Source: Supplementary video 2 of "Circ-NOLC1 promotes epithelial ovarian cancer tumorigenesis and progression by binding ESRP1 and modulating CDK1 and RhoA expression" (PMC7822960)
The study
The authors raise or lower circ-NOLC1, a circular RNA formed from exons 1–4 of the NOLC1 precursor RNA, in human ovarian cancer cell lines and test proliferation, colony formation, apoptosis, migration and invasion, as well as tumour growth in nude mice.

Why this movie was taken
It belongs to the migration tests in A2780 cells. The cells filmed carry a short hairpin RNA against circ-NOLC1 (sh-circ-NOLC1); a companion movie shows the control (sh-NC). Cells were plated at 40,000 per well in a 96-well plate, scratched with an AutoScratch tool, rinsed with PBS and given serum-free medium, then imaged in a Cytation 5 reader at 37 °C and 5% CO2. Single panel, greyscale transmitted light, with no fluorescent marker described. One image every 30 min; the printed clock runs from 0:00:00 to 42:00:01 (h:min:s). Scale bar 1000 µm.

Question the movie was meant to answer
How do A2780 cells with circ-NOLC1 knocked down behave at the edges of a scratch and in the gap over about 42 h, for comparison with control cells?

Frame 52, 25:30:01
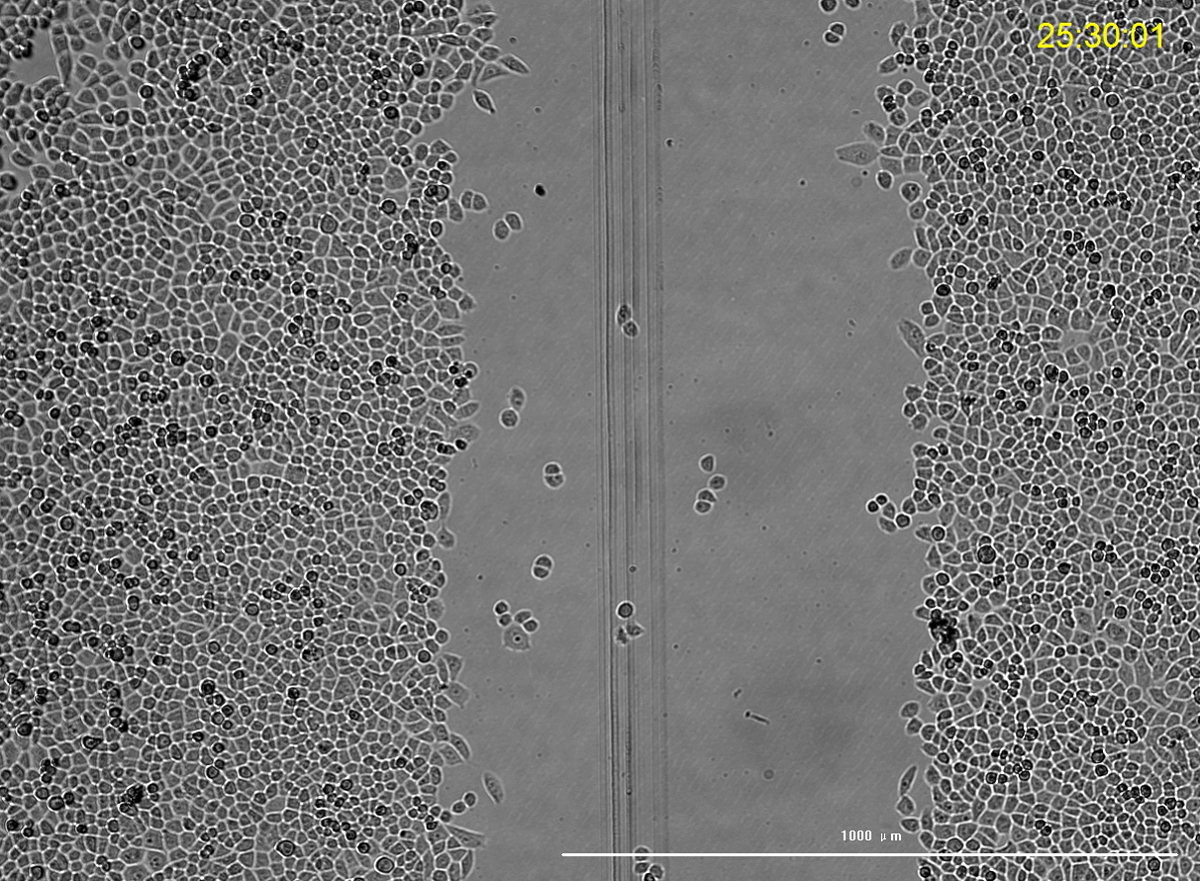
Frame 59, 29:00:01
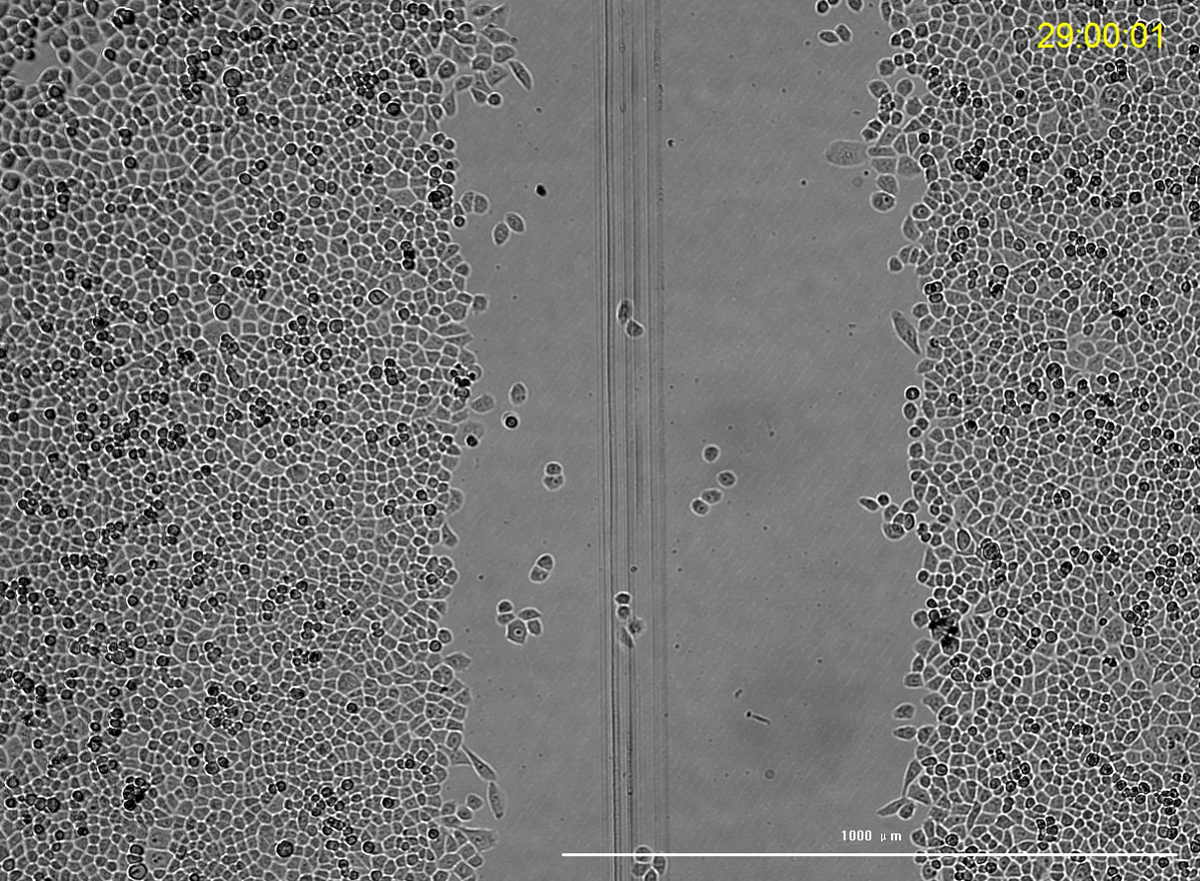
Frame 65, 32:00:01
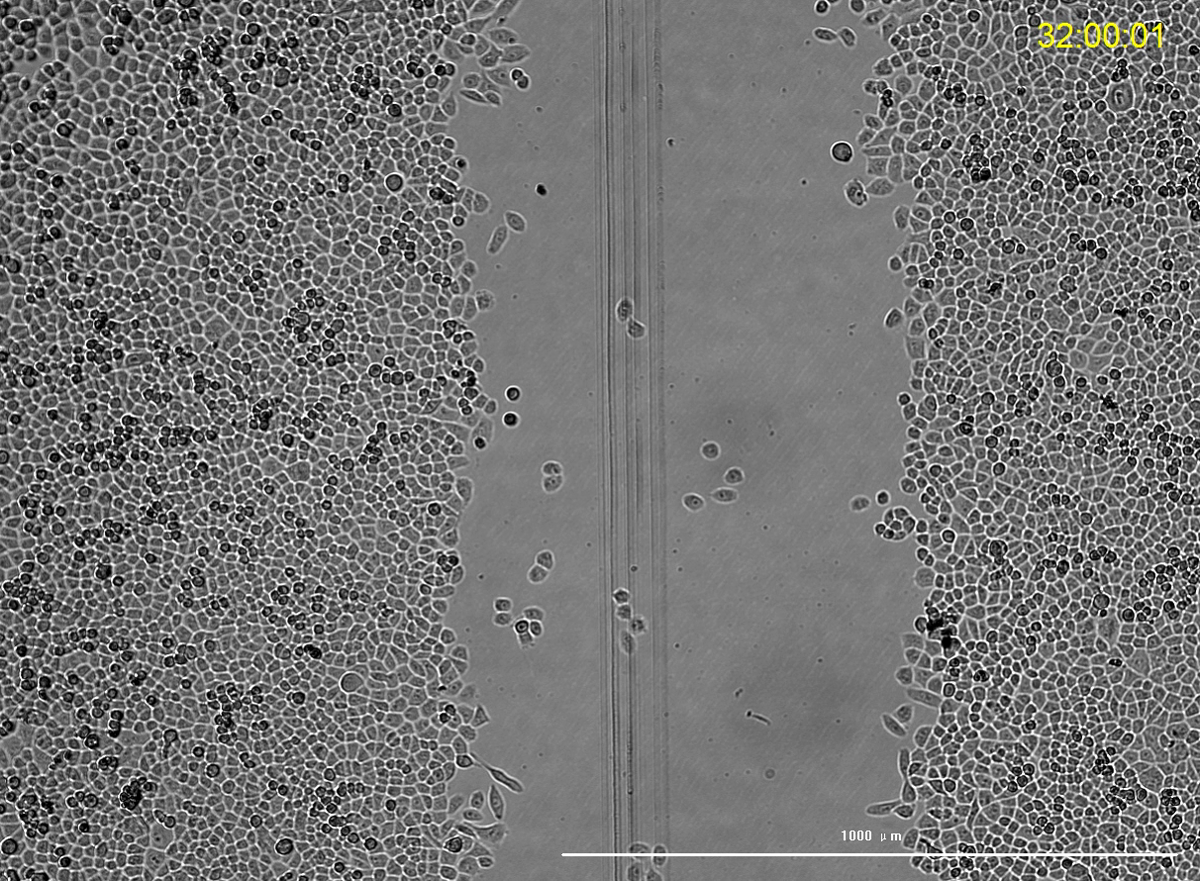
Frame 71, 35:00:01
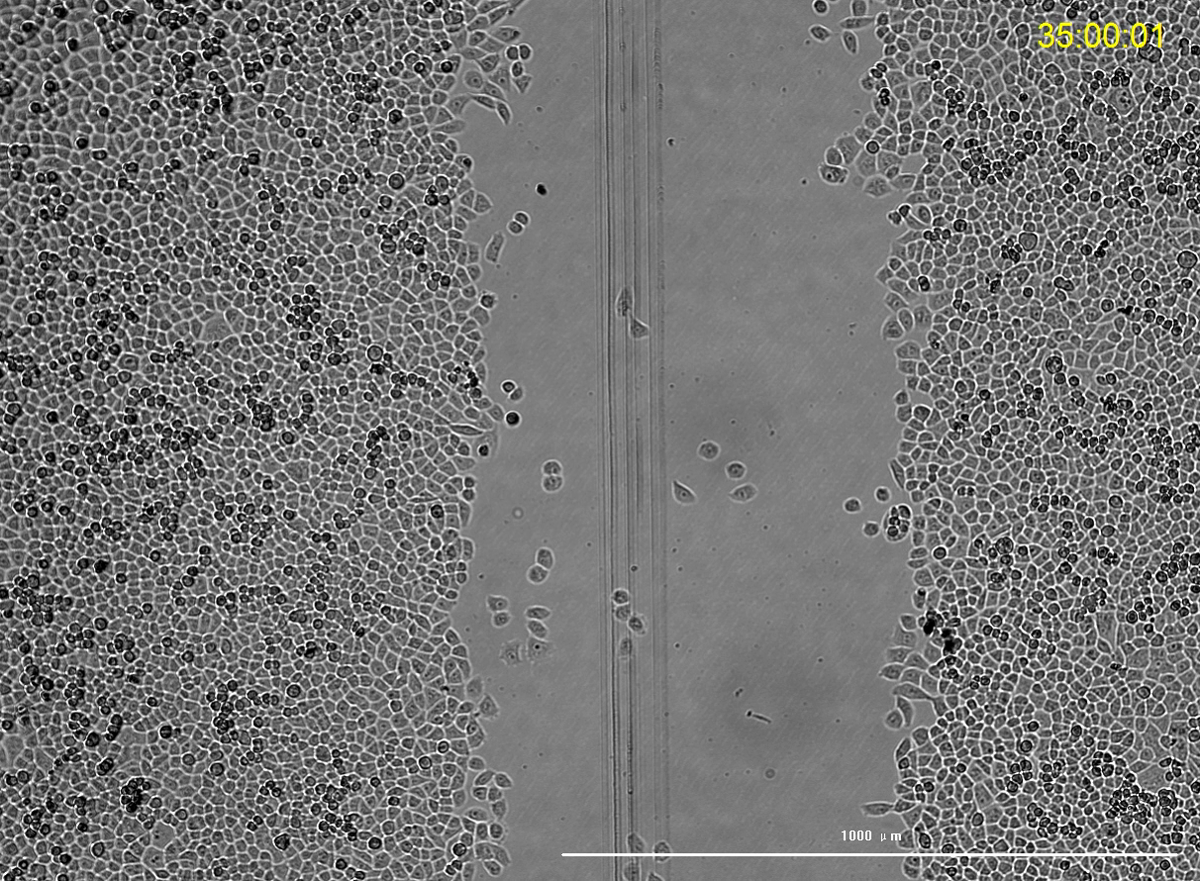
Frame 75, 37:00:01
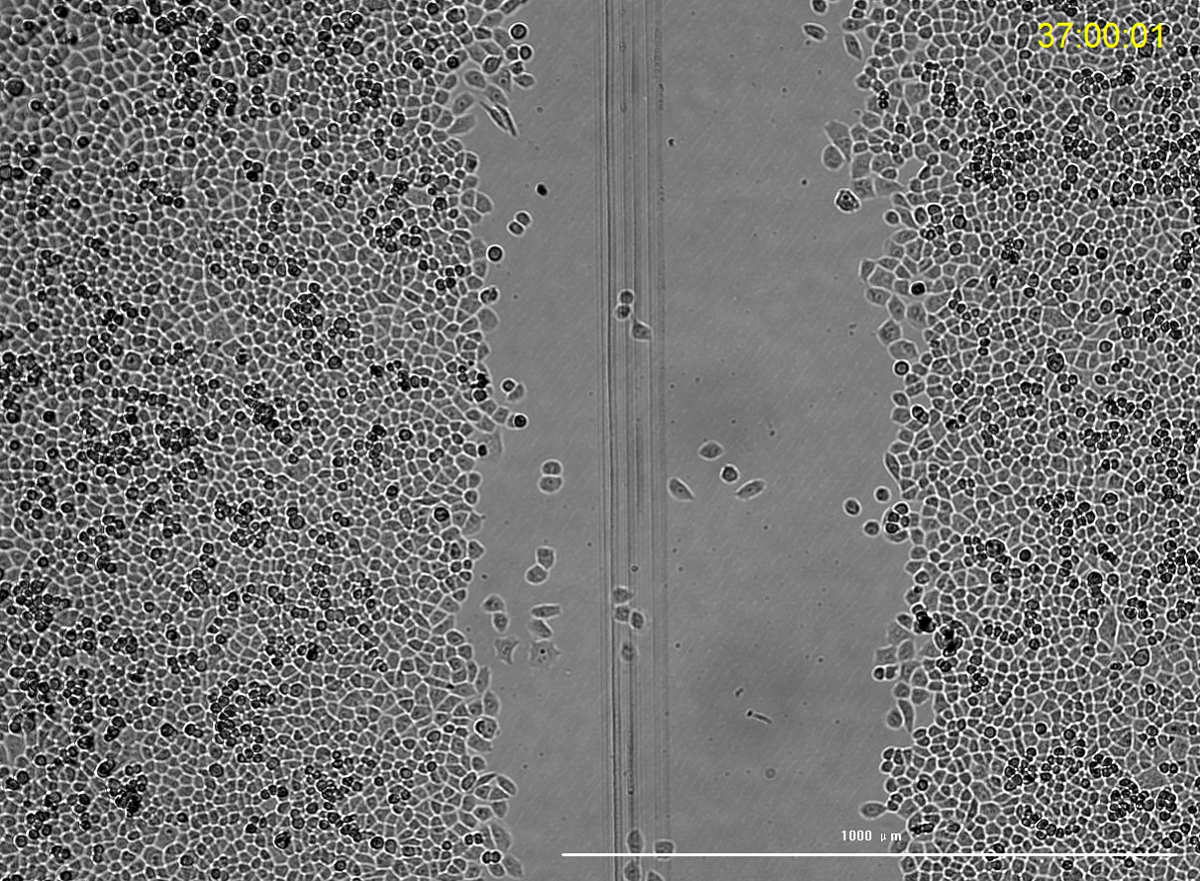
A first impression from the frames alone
Dark, rounded cells are dense deep in the layer and rare in a band next to the free edge. Seen: from about 25:30 onward, and clearly at 35:00 and 42:00, clusters of dark, rounded cells crowd the interior in the close-ups. The band of very roughly 100 µm behind the margin has few of them, and its attached cells look broader. The notes report that rounded cells accumulate, but not this gradient. Established: in other epithelia, local crowding can drive live-cell extrusion. Inference: the free edge may relieve compression over a finite distance, so these cells pile up or leave the layer only where that relief does not reach. The width of the band would then measure how far mechanical relief travels in this loosely attached line. An uneven initial plating density could produce the same picture.

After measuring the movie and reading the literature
Piled-up round cells are scarce near scratch edges
In two scratch movies of ovarian cancer cells, small dark round cells build up in the packed interior of each layer but stay rare in a strip roughly 150-240 µm wide behind all four edges, and that strip appears and widens as the edge advances.

Small dark round cells collect on or within these A2780 layers as they fill in, often in clusters that persist for hours in the crops viewed. The first reader saw them crowd the interior and avoid the free edge. At 39-42 h this holds at four of four margins in two movies. In the knockdown the first 50 µm holds 121 and 190 rounded cells/mm2 against about 650-800 at 350-450 µm; in the control, 57-63 against about 730-900. It is therefore not a knockdown effect, though there is one well per condition and no unscratched well.

Timing and width need correcting. In the knockdown the edge/interior ratio was still 1.06 and 1.25 at 24 h and fell to 0.31-0.35 by 42 h. The strip is roughly 150-230 µm wide by half-maximum, not 100 µm; fits are imprecise. Attached cells are broader at the edge at all four margins, about 600-900 against 380 µm2, with no consistent difference at the start.

Why is open. That band width measures a fixed mechanical reach is contradicted: the strip widens as the edge advances and late on exceeds the ground gained by only about 10-60 µm. Crowding fits the interior, where smaller attached cells accompany more rounded ones (rho -0.44, -0.52), but time is a confounder, and the relation vanishes within 150 µm of the edge.

Layer flow is the main rival, since motion is concentrated within 200-250 µm of the edge. A bootstrapped test that moves the 24-h rounded cells with the flow and adds uniform production leaves a shortfall at 80-160 µm at both knockdown margins: observed/predicted 0.37 [0.29-0.50] and 0.35 [0.23-0.51], persisting with flow doubled. At both control margins the intervals include one (0.45 [0.30-1.08], 0.59 [0.33-1.36]). Flow alone is thus disfavoured at two of four margins.

Plating contributes: both left layers sloped inward at 0 h, and control tile counts do not follow distance across the whole original layer. The round-cell front tracks margin shape at only one of four margins. Compression, extrusion, viability and individual fates were not measured.

The paper uses the movies only for migration; Fig. 4 and the supplements do not report this profile. The nearest opened work is density-driven MDCK layering, then edge/core differences in expanding sheets and confluence-linked shedding of viable cancer cells. What remains is a descriptive distance profile, a modest case of a known kind.

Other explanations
1. New ground and layer flow alone, about 35%. Rounded cells never arose on recently gained ground and older ones are diluted. For: half-maximum distance is close to advance plus about 10-60 µm late in the movies (sh right advance/half 81/130, 98/150; sh-NC left 113/130, 141/170, 182/190), and intervals in sh-NC include 1. Against: at both sh margins flow leaves 0.35-0.37 of the predicted count at 80-160 µm, robust to doubling the flow. Flow is measured on a mixed image of attached and rounded cells and uniform production is assumed, so it is not excluded.

2. Uneven plating, about 7%. For: both left layers had more rounded cells inward at 0 h, and sh left keeps rising to 700 µm. In sh-NC, tile counts inside the original layer do not follow distance overall (rho 0.03, -0.17), and sh-NC right follows initial rounded count better (0.39). Against: both right layers began flat; rank coefficient for distance in sh is 0.33 and 0.22 against 0.18 and 0.17 for initial density; within 350 µm distance rho is 0.48, 0.29, 0.25, 0.52.

3. Well position or convection, about 5%. The rounded front follows local margin shape at 1 of 4 margins (sh-NC left rho 0.82, p<0.001; others 0.35, 0.02, 0.26, not significant), so this is weak evidence against. Three profiles level off by about 300-400 µm.

4. Shading, focus, scaling, about 3%. Two detectors agree and the cells are plainly visible.

5. Death inside or re-spreading at the edge. Cannot tell, and overlaps the best reading. Round clusters persist for hours in crops viewed; bleb-like fragments were seen at one sh-NC edge crop.

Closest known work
Nearest: PMC13768340 (opened in passages). MDCK layers stratify by nucleation and growth, with stratified fraction rising with planar density and tested with aphidicolin. Same: cells leave the plane in scattered patches as density rises. Left as new: the profile against distance from a free edge, in A2780; a descriptive addition only.

- PMC7498264 (opened in passages): expanding MDCK sheets, analysed with a boundary zone of about 200 µm; large tissues gain a very dense, nearly arrested core. Same edge/interior split; no rounding or extrusion profile in the passages read.
- PMC11378474 (opened in passages): review of jamming versus live-cell extrusion under crowding. Same proposed mechanism; no scratch-edge profile in the passages read.
- PMC8124513 (opened in passages): adherent cancer lines shed viable floating cells that reattach, HeLa mainly at high confluence. No spatial map; A2780 not among its lines.
- PMC12571905, PMC4337653 (abstract openings only): crowding triggers extrusion.

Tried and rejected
- Fixed ~100 µm relief length: contradicted, strip widens with advance.
- Edge band at 25:30 in this movie: not there.
- Knockdown-specific effect: rejected, steeper in control.
- One area-to-rounding curve for all bins: fails within 150 µm.
- Rounded front tracking local margin shape: 1 of 4 margins only.
- Distance effect on whole-layer tiles: present in sh, absent in sh-NC.
- Sigmoid half-distance: unstable at sh left.
- First advection estimate had no error bars; repeated with bootstrap and flow scaling, which removed the claim for sh-NC.
- First margin tracer failed late at sh-NC right; replaced.
- All-cell counts not used for packing: detector saturates and mixes overlying and attached cells.

